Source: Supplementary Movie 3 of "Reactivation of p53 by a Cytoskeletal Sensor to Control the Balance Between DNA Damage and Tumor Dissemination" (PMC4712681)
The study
The authors use human melanoma cell lines on and in collagen, and tumours grown in mice, to ask how the actomyosin cytoskeleton, oxidative stress and DNA damage responses relate to cell shape and migration. One protein they study is PIG3, a p53-induced oxidoreductase.

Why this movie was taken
It is the control of a pair, made to characterise stable cell lines later used for tumour imaging in mice. It shows A375M2 human melanoma cells stably transfected with GFP and empty vector (pcDNA3), seeded on a thick layer of atelopeptide bovine collagen I. The partner movie shows cells with wild-type PIG3 instead. Single panel, time-lapse with a 10x objective: GFP (green, marks the transfected cells) over a greyscale transmitted-light image. The printed clock runs from 00:00:00 to 19:00:00, read as hours:minutes:seconds; about 115 distinct frames suggests about 10 min per frame (interval not stated). Scale bar 20 µm.

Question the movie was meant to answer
What shape do these control cells have on collagen, and how do their shape and position change over time?

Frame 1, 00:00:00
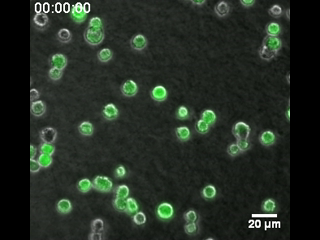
These A375M2 melanoma cells sit on a thick, compliant collagen I layer that they can grip, deform and crawl over. In earlier work, this highly metastatic line was typically rounded and amoeboid: Rho-ROCK signalling keeps myosin II active, so the contractile cortex under the membrane holds the cell round and pressurises the cytoplasm. Where the membrane detaches from the cortex or the cortex gives way, a bleb swells out, then retracts as actin and myosin reassemble beneath it. When contractility falls, or Rac-driven actin protrusion dominates, such cells can elongate instead. Cells carrying the empty vector have only their own PIG3, so they give the baseline for asking whether added PIG3 changes that balance.

At the start, almost every cell is round and about 10-15 µm across, alone or in pairs and small clusters, with no long protrusions. Several have knobbly margins, notably the large oval cell in the close-up, which suggests cortical blebbing, though one frame cannot show blebs growing or retracting. GFP fills the cell bodies at varied levels, and a few cells show little or none, probably reflecting uneven expression. Roundness alone does not yet prove an amoeboid state, because recently seeded cells that have not spread would look similar; persistence over the coming hours will help separate the two.

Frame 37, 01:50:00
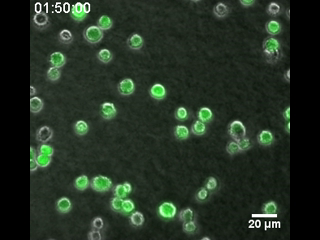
The cells keep their rounded, contractile-looking form for nearly two hours, with uneven, changing margins and no sustained elongation. This fits a stable amoeboid state, but slow spreading is not yet excluded. Most cells barely travel, while a few make short, abrupt moves. The small bright cell above the lower cluster stays put until 01:20, then covers roughly 10 µm within one ten-minute interval to touch the cluster at 01:30. Rounded cells probably move this way through cortical contraction and blebbing with weak adhesion, although the collagen could also be pulling them together.

Contacts look loose: the overlapping pair near the clock separates into neighbouring cells, and another pair on the same side closes up at about 00:50 and has parted again by 01:20.

The isolated round cell in the lower half most likely divides between 01:40 and 01:50, as two smaller cells lie close together where it had been. Cytokinesis itself is not resolved, and because these cells are already round, mitotic rounding gave no obvious warning.

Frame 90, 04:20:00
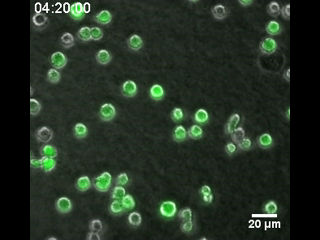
Most cells are still round after more than four hours, so slow spreading looks less likely and a sustained amoeboid state more so. The cortex remains active: the large cell beside the lower cluster rounds up by about 03:00, then pushes out a broad lobe, unless the lobe belongs to a second cell beneath it. At the left edge a cell becomes densely bubbly from about 02:30 to 03:40, then stretches against its bright neighbour; contractility probably relaxes locally, but early death could also begin this way.

The round cell near the clock most likely divides between 02:20 and 03:00: it turns angular, then lobed, and ends as two smaller adjacent cells. In the dim chain, the large oval "cell" resolves by 02:40-02:50 into GFP-positive bodies and an unlabelled neighbour, so it was at least partly an overlap, and the GFP-positive part may have divided. Its dim GFP bodies pile up compactly until 03:50, then form a rod about 17 µm long by 04:20, which could be one elongated cell or two daughters in line.

The granular, unlabelled body at the right balloons from 02:00 into a faint ghost more than 20 µm wide, probably a dying cell losing membrane integrity.

Displacements stay short; the lower-half pair from the earlier likely division draws together and reorients.

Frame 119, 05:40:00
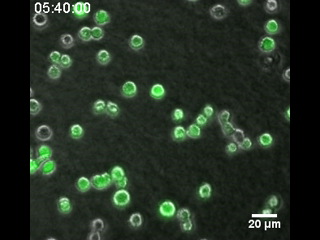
Division now produces much of the shape change, and the daughters return to the rounded state instead of spreading. Four round cells are each replaced by two smaller neighbours: one in the centre of the left half by 05:00, one in the upper left and one in the central group by 05:10, and one beside the scale bar by 05:40. The first pair is the most revealing: its daughters stretch into a knobbly chain about 35 µm long at 05:10, then shorten into separate compact cells by 05:40. After mitosis, the cortex is probably reorganising, with uneven contractility and blebs driving brief elongation before cortical tension recovers. This reversal favours an amoeboid state over slow spreading. A lower-left cell also shrinks to a knobbly body at 05:00 and is two-lobed by 05:10, but division is uncertain.

The lower cluster does the opposite of dividing. Between 04:50 and 05:00 its four stacked cells become three: the brightest apparently rises to the top of the stack, and the two dimmer, touching cells are replaced by one large, smooth round body. The cluster's total GFP changes by only about 2 per cent, and the large body holds roughly the GFP of the two dimmer cells together, so no cell was lost. Sisters refusing through an unsevered bridge would produce such a cell; close overlap cannot be excluded, because no membrane marker is present.

The dim rod stays elongated while bending and constricting, so roundness is not universal, and the probable dead ghost collapses into debris.

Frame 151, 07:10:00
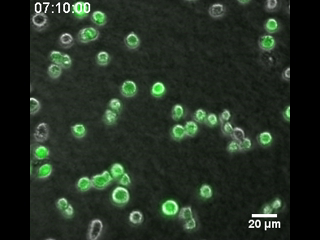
The most mobile cells are now the small pairs from recent divisions, which stay round while shuttling and pivoting rather than migrating persistently. The central pair shifts about 10 µm left against its neighbour by 06:10, overlaps into one compact, bright body at 06:20, and by 06:30 has swung back to the right to reach the dim chain. The left-half pair turns about 90° between 06:40 and 06:50 and drifts a few micrometres. Such reversals suggest weak adhesion and unstable polarity, with probable cortical contraction and blebbing giving brief pushes; mutual tethering or collagen recoil could also contribute.

The uncertain lower-left cell now resolves into two small bodies, strengthening the case for division. The unlabelled round cell at the left becomes two-lobed by 06:00 but is one rough oval by 07:10, and the unlabelled stacked pair at the lower edge also loses its waist and shares one outline by 07:10. As with the large body under the lower cluster, failed cytokinesis, overlap or transient constriction could explain either.

At the left edge, the cell that bubbled and stretched earlier darkens around 05:50 and is gone by 07:10, with granular debris where it lay, so it has probably died. One bright neighbour is briefly spindle-like, then broadens. The dim rod separates into two compact bodies by about 06:10, which fits two daughters in line better than one elongated cell.

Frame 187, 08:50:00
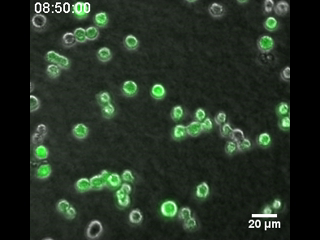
The most striking event is the abrupt partition of the large, smooth round cell beneath the lower cluster, the one that appeared when two bodies came together at about 05:00. It holds its shape until 07:40, is lobed by 07:50, and by 08:00 three knobbly, GFP-containing bodies occupy its place. They rearrange and remain distinct at 08:30, with the lower two closely joined by 08:50. A tripolar mitosis is plausible: a cell made by refused sisters would carry extra centrosomes, and multinucleated cells in other cultures often enter multipolar divisions (PMC4891019). Without labelled chromosomes, apoptotic fragmentation or hidden overlapping cells remain possible.

The unlabelled left-edge cell, where I considered failed cytokinesis, becomes densely bubbly from 07:20 to 08:20, then resolves into two smaller bodies by 08:30. Vigorous cortical blebbing with delayed separation would explain this, but a dying cell blebs in the same way.

Elongation again proves reversible: the left-edge spindle cell is round by 08:50. Movement remains episodic; the upper member of the left-half pair shifts about 6 µm after 08:30 while its sister barely moves, probably by a short contractile or bleb-driven push. Other cells mostly regroup locally, including the overlapping upper-left pair, which has separated by 07:40.

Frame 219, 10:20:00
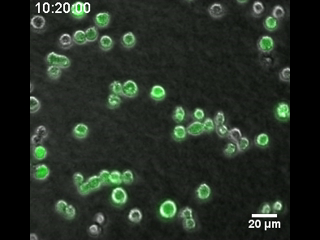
The three bodies beneath the lower cluster do not stay separate. They draw together by 09:20, leave a large body with one small lobe by 10:00, and form a single smooth round cell about 13 µm across by 10:20. A completed three-way division and apoptotic fragmentation now look unlikely. Furrow regression after failed cytokinesis probably fits best; in other cultured cells, multinucleated cells have been filmed splitting into several bodies that then fused back into one (PMC4891019). That would leave extra chromosomes here, although extreme cortical lobing in one cell could look the same.

Ordinary division continues nearby. The large unlabelled oval becomes two bodies by 09:00, and a third emerges beside them by 09:50, from outside the field or from a further division. The cluster's leftmost round cell is replaced by two smaller ones by 10:00.

Motility is bursty: one upper-left cell, with no neighbour in contact, stays put until 09:20, then shifts about 10 µm by 09:30. The left-half pair's upper member jumps about 8 µm between 09:40 and 09:50 and the pair then touches a round neighbour. Both moves occur without elongation, as expected of amoeboid, weakly adhesive motility, though collagen recoil could contribute.

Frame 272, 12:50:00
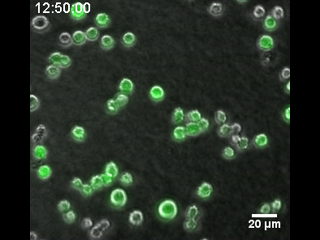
The control cells remain rounded and locally mobile: they reverse direction and change partners without elongating to travel. One upper-left cell moves about 7 µm to touch a neighbour between 11:10 and 11:30, stays there past 12:20, and is back by 12:50. The left-half pair pivots, its upper member slipping below the larger round cell around 11:50. In the lower cluster, one cell rides up out of the chain after 12:20 and a gap opens beside the end cell, so contacts still look weak. Short cortical contractions or blebs probably drive these moves.

The unlabelled cell in the dim chain is a compact ring until 12:10, a curved crescent at 12:20-12:30 and two small bodies from 12:40, probably a division, though a transiently constricted single cell could look alike. Among the unlabelled cells at the lower left, three bodies are visible from 10:30; two of them lie end to end as a dumbbell from 11:20. Two touching cells explain this more simply than one cell throwing out a lobe.

The cell that re-formed beneath the cluster stays single and round, consistent with failed cytokinesis or transient lobing, and against fragmentation.

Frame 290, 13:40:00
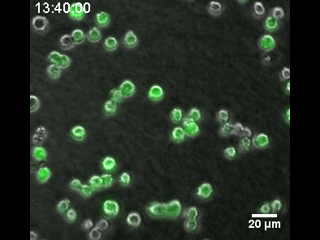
Mitotic exit probably explains the biggest shape change. The large, smooth, bright cell in the lower half stays about 15 µm round until 13:30, then by 13:40 has become a two-lobed body about 27 µm long. Polar relaxation and an equatorial actomyosin furrow would produce this form within one interval, and the long round phase fits mitotic rounding. A switch to elongated migration could look similar at first, so whether two daughters separate will be the test.

The cell that re-formed beneath the cluster also moves abruptly, about 9 µm between 13:30 and 13:40, and stays compact, suggesting a contractile or bleb-driven push. Above it, the cell leaving the chain is fully detached by 13:00 and rounds up.

In the central group, neighbours overlap at 13:20, part at 13:30 and overlap again, so contacts remain fluid. The two small unlabelled bodies in the dim chain draw together into one joined outline by 13:30, which weakens the case for a completed division there. The unlabelled dumbbell at lower left narrows at its waist but stays joined, as two cells in contact would.

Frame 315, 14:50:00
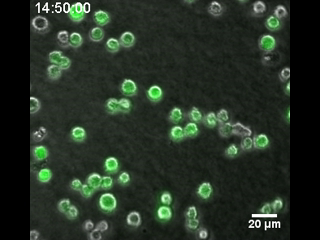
The test set by the two-lobed cell in the lower half favours division over a switch to elongated migration. It bends and twists at 13:50, forms two bodies by 14:00, and these become compact and round by 14:50. The lower body is irregular and lobed until about 14:30, so cortical tension probably recovers over tens of minutes. The daughters look unequal, about 9 and 12 µm across, perhaps because unstable polar blebs displaced the furrow, though differences in height or flattening could also contribute.

Motility remains fast and local. A central-group cell sits to the right of its overlapping neighbour by 14:00, jumps about 10 µm between 14:10 and 14:20, and reaches the dim chain by 14:50, still compact. An upper-left cell overlaps its neighbour at 14:10 and is back beside its other neighbour by 14:50. Weak adhesion with contractile or bleb-driven pushes would explain both.

The two bodies I called a probable division in the dim chain now share one angular outline, so overlap, failed separation or transient lobing must be reconsidered.

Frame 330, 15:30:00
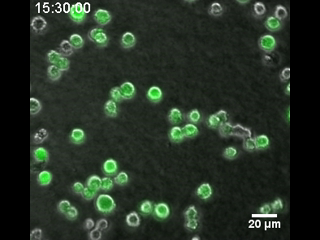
The smaller daughter from the recent lower-half division now becomes motile while staying round, showing that these cells can travel soon after mitosis without spreading or elongating. It swings from above its sister to beside her, about 17 µm in 40 minutes, roughly half of it between 15:00 and 15:10. The larger sister shifts only a few micrometres and a narrow gap opens, which makes a tight tether less likely.

Other moves are equally jumpy and often reversed. An upper-left cell overlaps one neighbour at 15:00, parts from it by 15:10, and jumps about 9 µm back onto it by 15:30. The central-group cell first backs away from the dim chain, then returns about 8 µm to overlap a round cell there. The left-half pair folds together, turns and separates as its upper member reaches the large round neighbour. Brief contractile or bleb-driven pushes with weak adhesion still fit best.

The angular unlabelled body in the dim chain stays elongated and undivided, further weakening the division reading there.

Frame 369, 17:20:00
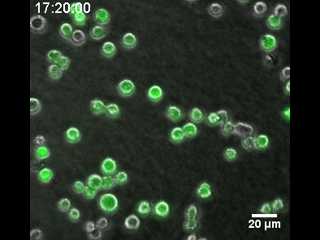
The cells still travel by pivoting and hopping between neighbours, keeping compact bodies. The upper member of the left-half pair leaves the large round cell by 16:00, then swings to its sister's left by 16:40, about 18 µm overall. The sister barely moves, and the two remain joined at a narrow contact. This renewed orbiting makes a persistent tether or adhesion between them likelier than my emphasis on loose contacts allowed, with cortical contractions or blebs probably driving the swing.

Contact with other neighbours is more fluid. One upper-left cell leaves its overlap by 15:40 and shuttles between neighbours. Beside it, an unlabelled cell and its GFP-positive neighbour rotate around each other, mostly after 16:40. The central-group cell leaves the dim chain by 15:40, returns by 16:30, and briefly parts from it again at 17:10.

Division continues late: the bright cell under the clock, single at 15:50, is two overlapping rounded cells by 16:00. At the left edge the unlabelled pair that bubbled hours earlier is reduced to one small granular body by 16:00, so death now looks likelier than recovery there.

The angular unlabelled body in the dim chain broadens without dividing, so its elongated shape is partly reversible. The large re-formed cell stays single and round, still consistent with failed cytokinesis.

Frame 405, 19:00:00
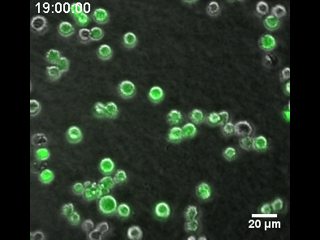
One cell in the lower cluster probably dies by apoptosis. It is smooth and round until 17:50, is broken into many small GFP-containing bodies by 18:00, and has not re-formed by 19:00. Caspase-cleaved ROCK1 drives forceful contraction and blebbing in apoptotic cells elsewhere (PMC8087448) and could power this breakup. The earlier three-lobed cell recovered after over two hours, so extreme mitotic blebbing is not fully excluded. At the left edge, the small granular unlabelled body left from the cell that bubbled earlier swells from 18:20 into a pale, dark-centred ghost by 18:40, suggesting membrane failure and making its death fairly secure.

The smaller lower-half daughter leaves her sister, covering about 11 µm between 18:10 and 18:20 to reach the large re-formed cell, and stays compact. The central-group cell again leaves the dim chain and returns by 18:40, while the left-half pair folds together.

The angular body in the dim chain finally rounds up by 19:00, so even hours-long elongation is reversible. After 19 hours most control cells remain round, with local, reversing movement, which strongly favours sustained amoeboid behaviour over delayed spreading.

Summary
Contractile cortical actomyosin probably holds these melanoma cells round on soft collagen, with little adhesive spreading. The cells start round, about 10-15 µm across, and most are still round at 19:00. Knobbly, changing margins suggest blebbing, though individual bleb cycles are barely resolved at these intervals.

Division drives much of the shape change. Daughters of the left-half cell form a chain about 35 µm long at 05:10 and are compact by 05:40. The lower-half cell becomes two-lobed at 13:40, and its daughters are round by 14:50. Under the lower cluster, two touching cells are replaced by one large round body at 05:00, which splits into three by 08:00 but is single again by 10:20.

Movement is local and jumpy: cells hop about 8-11 µm within 10-20 minutes, pivot around neighbours and often return. Weak adhesion with contractile or bleb-driven pushes is the likely mechanism, but neither was measured. A few cells probably die, including one in the lower cluster that fragments by 18:00.

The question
The control cells are predominantly round, with smooth or knobbly edges, and remain so for 19 hours (compare 00:00, 10:20 and 19:00). Elongation is uncommon and often reversible: the left-edge spindle cell is round by 08:50, and the angular unlabelled cell, elongated at 14:50, is round by 19:00. Positions change through short, reversing moves and local regrouping, while several isolated cells end within a few micrometres of where they began.

The movie answers the descriptive question clearly for shape and partly for movement, because cells overlap and individual tracks are ambiguous. It cannot show what PIG3 does without the partner movie, nor prove that myosin II maintains the rounding.

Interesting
1. The large cell under the lower cluster appears when two cells come together (05:00), splits into three (08:00) and becomes one again (10:20), staying large and round to 19:00. Refused sisters followed by a failed multipolar division would explain all three steps; such sequences are known in other cultured cells (PMC4891019). Confidence is moderate, since overlap at the start and extreme cortical lobing later could look the same. Labelled histone, tubulin and membrane would show nuclei, spindle poles and fusion.

2. The left-half sisters stay together for about 14 hours, orbiting each other yet ending near their 05:40 position, whereas the lower-half sisters separate by 18:20. A persistent midbody bridge or cell-cell adhesion could turn bursts of motility into rotation. The pairing is clear but its cause is uncertain; midbody and membrane markers, or laser cutting of the contact, would test it.

3. Moves are conspicuous among recent daughters and cells with neighbours, while the bright, isolated central cell stays within about 2 µm of its start for 19 hours. The rule is not strict: an isolated upper-left cell jumps about 10 µm between 09:20 and 09:30. Mitotic exit, contact or collagen pulling could promote motility. Confidence is low without full tracking; sparse seeding, a cell-cycle reporter and beads embedded in the collagen would separate these causes.

